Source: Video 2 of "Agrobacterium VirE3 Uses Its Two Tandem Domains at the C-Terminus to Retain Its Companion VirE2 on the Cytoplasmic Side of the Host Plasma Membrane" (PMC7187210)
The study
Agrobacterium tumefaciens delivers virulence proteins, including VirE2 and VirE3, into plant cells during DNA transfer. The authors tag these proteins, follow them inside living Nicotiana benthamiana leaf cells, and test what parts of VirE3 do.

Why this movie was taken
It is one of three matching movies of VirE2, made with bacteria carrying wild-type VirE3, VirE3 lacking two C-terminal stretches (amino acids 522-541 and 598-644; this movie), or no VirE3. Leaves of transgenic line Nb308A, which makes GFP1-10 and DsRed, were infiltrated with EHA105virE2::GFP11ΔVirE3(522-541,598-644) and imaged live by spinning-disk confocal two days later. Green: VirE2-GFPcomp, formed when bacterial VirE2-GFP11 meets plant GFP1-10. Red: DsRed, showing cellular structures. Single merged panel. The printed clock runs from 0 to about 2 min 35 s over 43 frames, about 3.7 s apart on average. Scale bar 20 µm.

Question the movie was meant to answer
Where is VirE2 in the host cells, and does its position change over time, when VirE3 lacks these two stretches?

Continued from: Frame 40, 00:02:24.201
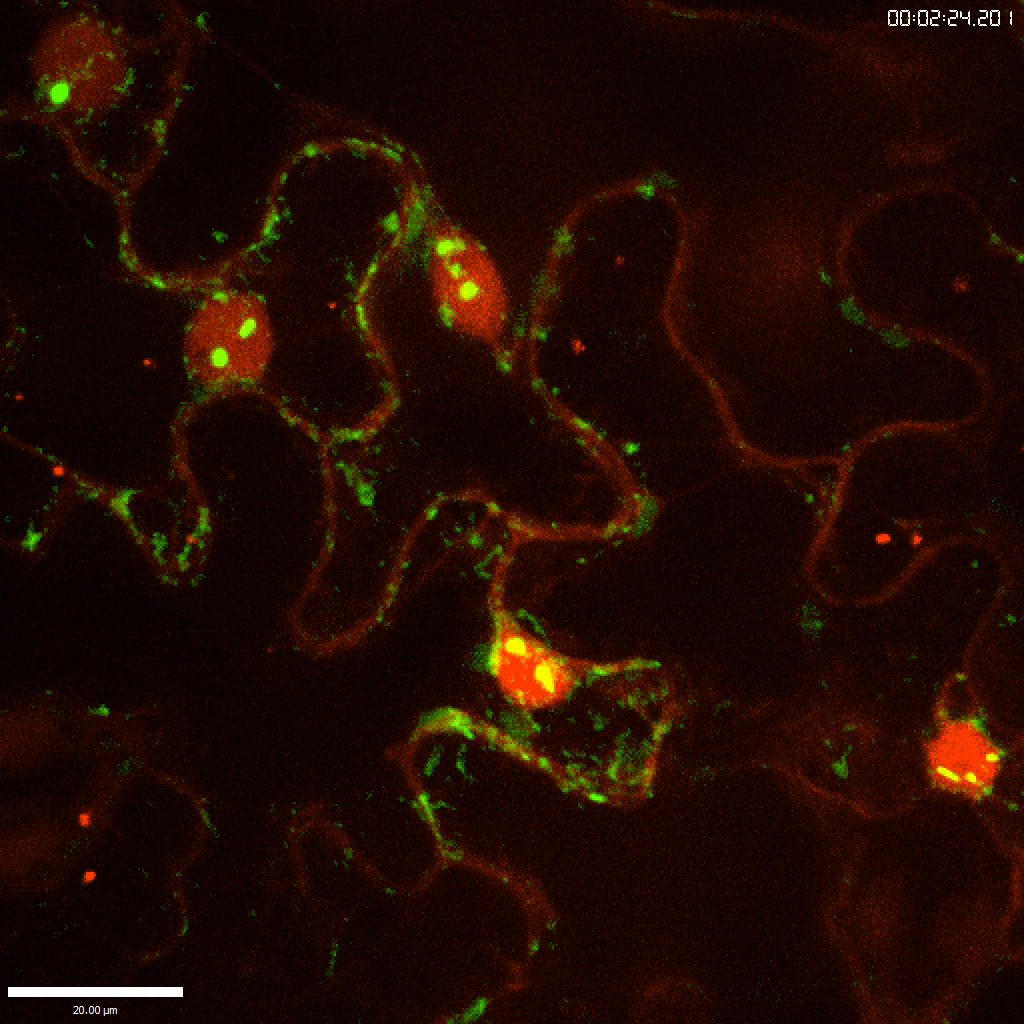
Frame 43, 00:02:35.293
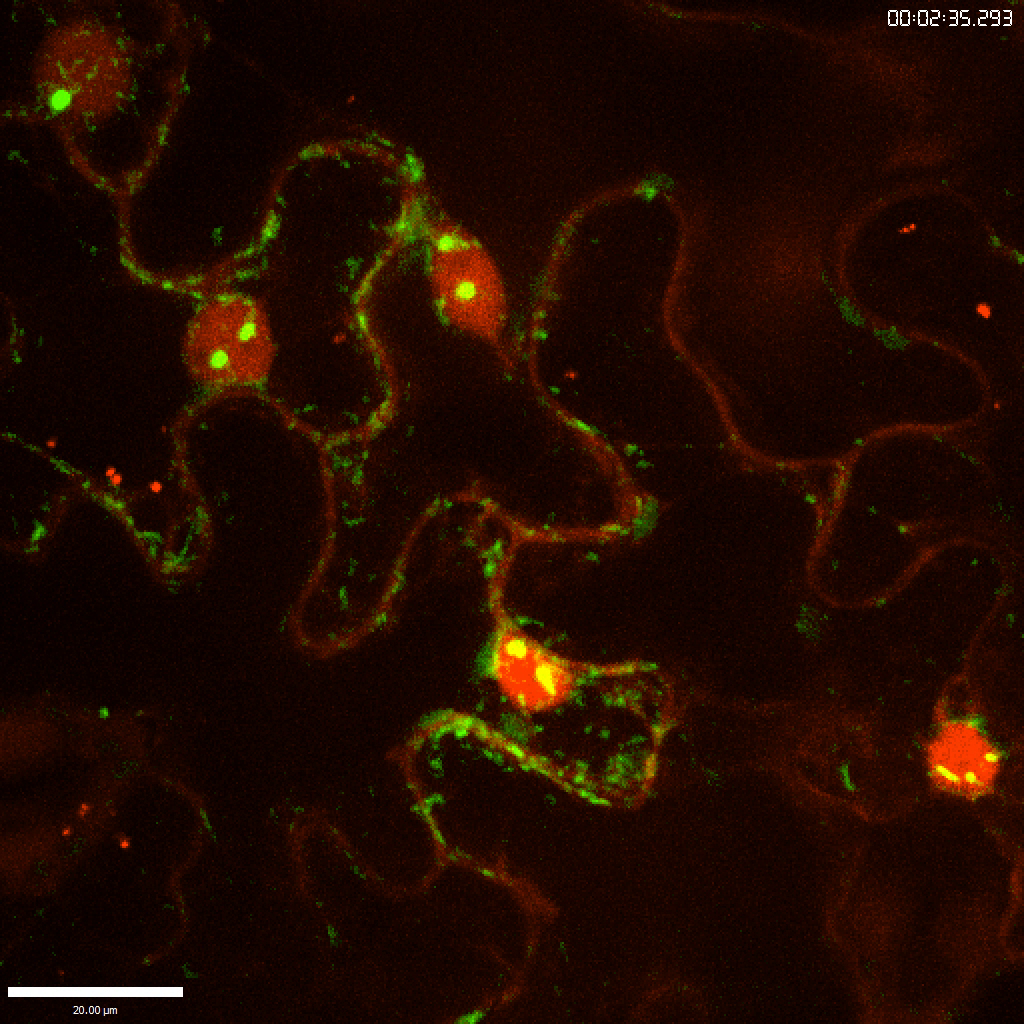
Cytoplasmic VirE2 is still streaming past nuclei, and the streak that crossed the upper-middle nucleus proves transient. Its remnant patches clear within 4 seconds, leaving the polar patch and the central body in place. This favours passage through cytoplasm over the nuclear surface rather than import. By the end, fine VirE2 filaments also lie across the upper-left nucleus, and another reaches from the left nucleus's rim toward one of its bright bodies. These too probably lie in overlying cytoplasm, though a single section cannot exclude entry.

The VirE2 clump below the three-cell junction loosens into filaments within 4 seconds, then into scattered patches, while VirE2 newly gathers on the margin above the central nucleus. The dense streak below that nucleus thins into finer lines.

Across the movie, then, VirE2 with truncated VirE3 occupies a mobile cytoplasmic pool and long-lived bodies on or in nuclei. Most bodies were there from the start; only the upper-middle nucleus's polar patch built up during the movie, and it then held. Some VirE2 is apparently nuclear, but judging import efficiency requires the matching movies and counts across cells.

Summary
Agrobacteria deliver VirE2-GFP11 into leaf epidermal cells, where host GFP1-10 makes it fluoresce. From 0 s, VirE2 occupies two pools: filaments and clumps in the thin cytoplasm around large vacuoles, and compact bodies inside DsRed-filled nuclei.

The cytoplasmic pool rearranges within seconds: about 20 s later only around a quarter of the bright VirE2 overlaps its earlier position. VirE2 follows vacuole-crossing strands that remodel around 37 s. It gathers into a dense streak below the central nucleus by 1:18 and spreads along that margin by 1:40. At about 2:02 a filament apparently runs 12 µm along a strand at 1.5-2 µm/s. By 2:24 another appears to move the opposite way on the same lobe and streaks across the upper-middle nucleus, then clears by 2:28. These speeds and routes fit actomyosin-driven streaming, with VirE2 perhaps riding on ER, but neither actin nor ER is labelled.

Most nuclear bodies persist throughout and move with their nuclei. One new patch builds at the upper pole of the upper-middle nucleus between about 0:40 and 1:30 and then holds. Fewer filaments remain visible in the lower cells by the end; focus change, bleaching or true loss could explain this.

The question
With truncated VirE3, VirE2 lies along the cell cortex, on cytoplasmic strands, around nuclei and apparently inside several nuclei. Cytoplasmic VirE2 changes position continually (compare 0, 37 s, 1:18 and 2:02), whereas most nuclear bodies stay in place within their nuclei (0 to 2:35).

The matching movies give this its meaning. With wild-type VirE3, VirE2 sits mostly as bright spots beaded along the cell margins, and about 70% of its bright signal overlaps its position 20 s later. Without VirE3, VirE2 forms short moving filaments and about 22% overlaps, close to the 24% here. The truncated VirE3 therefore behaves like no VirE3: the two stretches appear to be needed to hold VirE2 at fixed sites at the cell edge, probably on the plasma membrane, where VirE3 and VirE2 are known to meet (PMC8639510). This is one field per strain and no membrane marker, so replicates are needed.

No import event is demonstrated. The streak across a nucleus by 2:24 probably lay over its surface, and single sections cannot prove that every body is internal. Compact nuclear bodies appear in all three movies, so losing these stretches does not visibly abolish nuclear entry; whether it changes efficiency needs counts across cells.

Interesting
1. The upper-middle nucleus has only faint VirE2 at its upper pole until about 0:40. A compact patch then grows from 0.3 to about 3.5 µm² by 1:40 and persists to 2:35, moving with the nucleus. It could be VirE2 docking at the envelope, a new nuclear body, or focus change as the nucleus shifts. Confidence is high that it brightens, low on cause. Test with fast z-stacks and a nuclear-envelope marker.

2. Nuclei move relative to nearby margins. After allowing for slow field drift, bodies in the left and upper-left nuclei shift about 2.1 and 2.8 µm broadly one way, and the body in the upper-middle nucleus about 2.8 µm roughly the other way. Actin-driven nuclear positioning is likely; any link to infection is a guess. Confidence is moderate. Test with actin inhibitors and uninfected leaves.

3. Nuclear bodies differ between cells: mostly round in the left-hand nuclei, larger or elongated in the central and far-right nuclei, where DsRed is brighter. Expression level, VirE2 dose or nuclear compartment might set their form. Confidence is low, with few nuclei. Test by measuring many nuclei with nucleolar and chromatin markers, and use FRAP to ask whether bodies exchange VirE2.

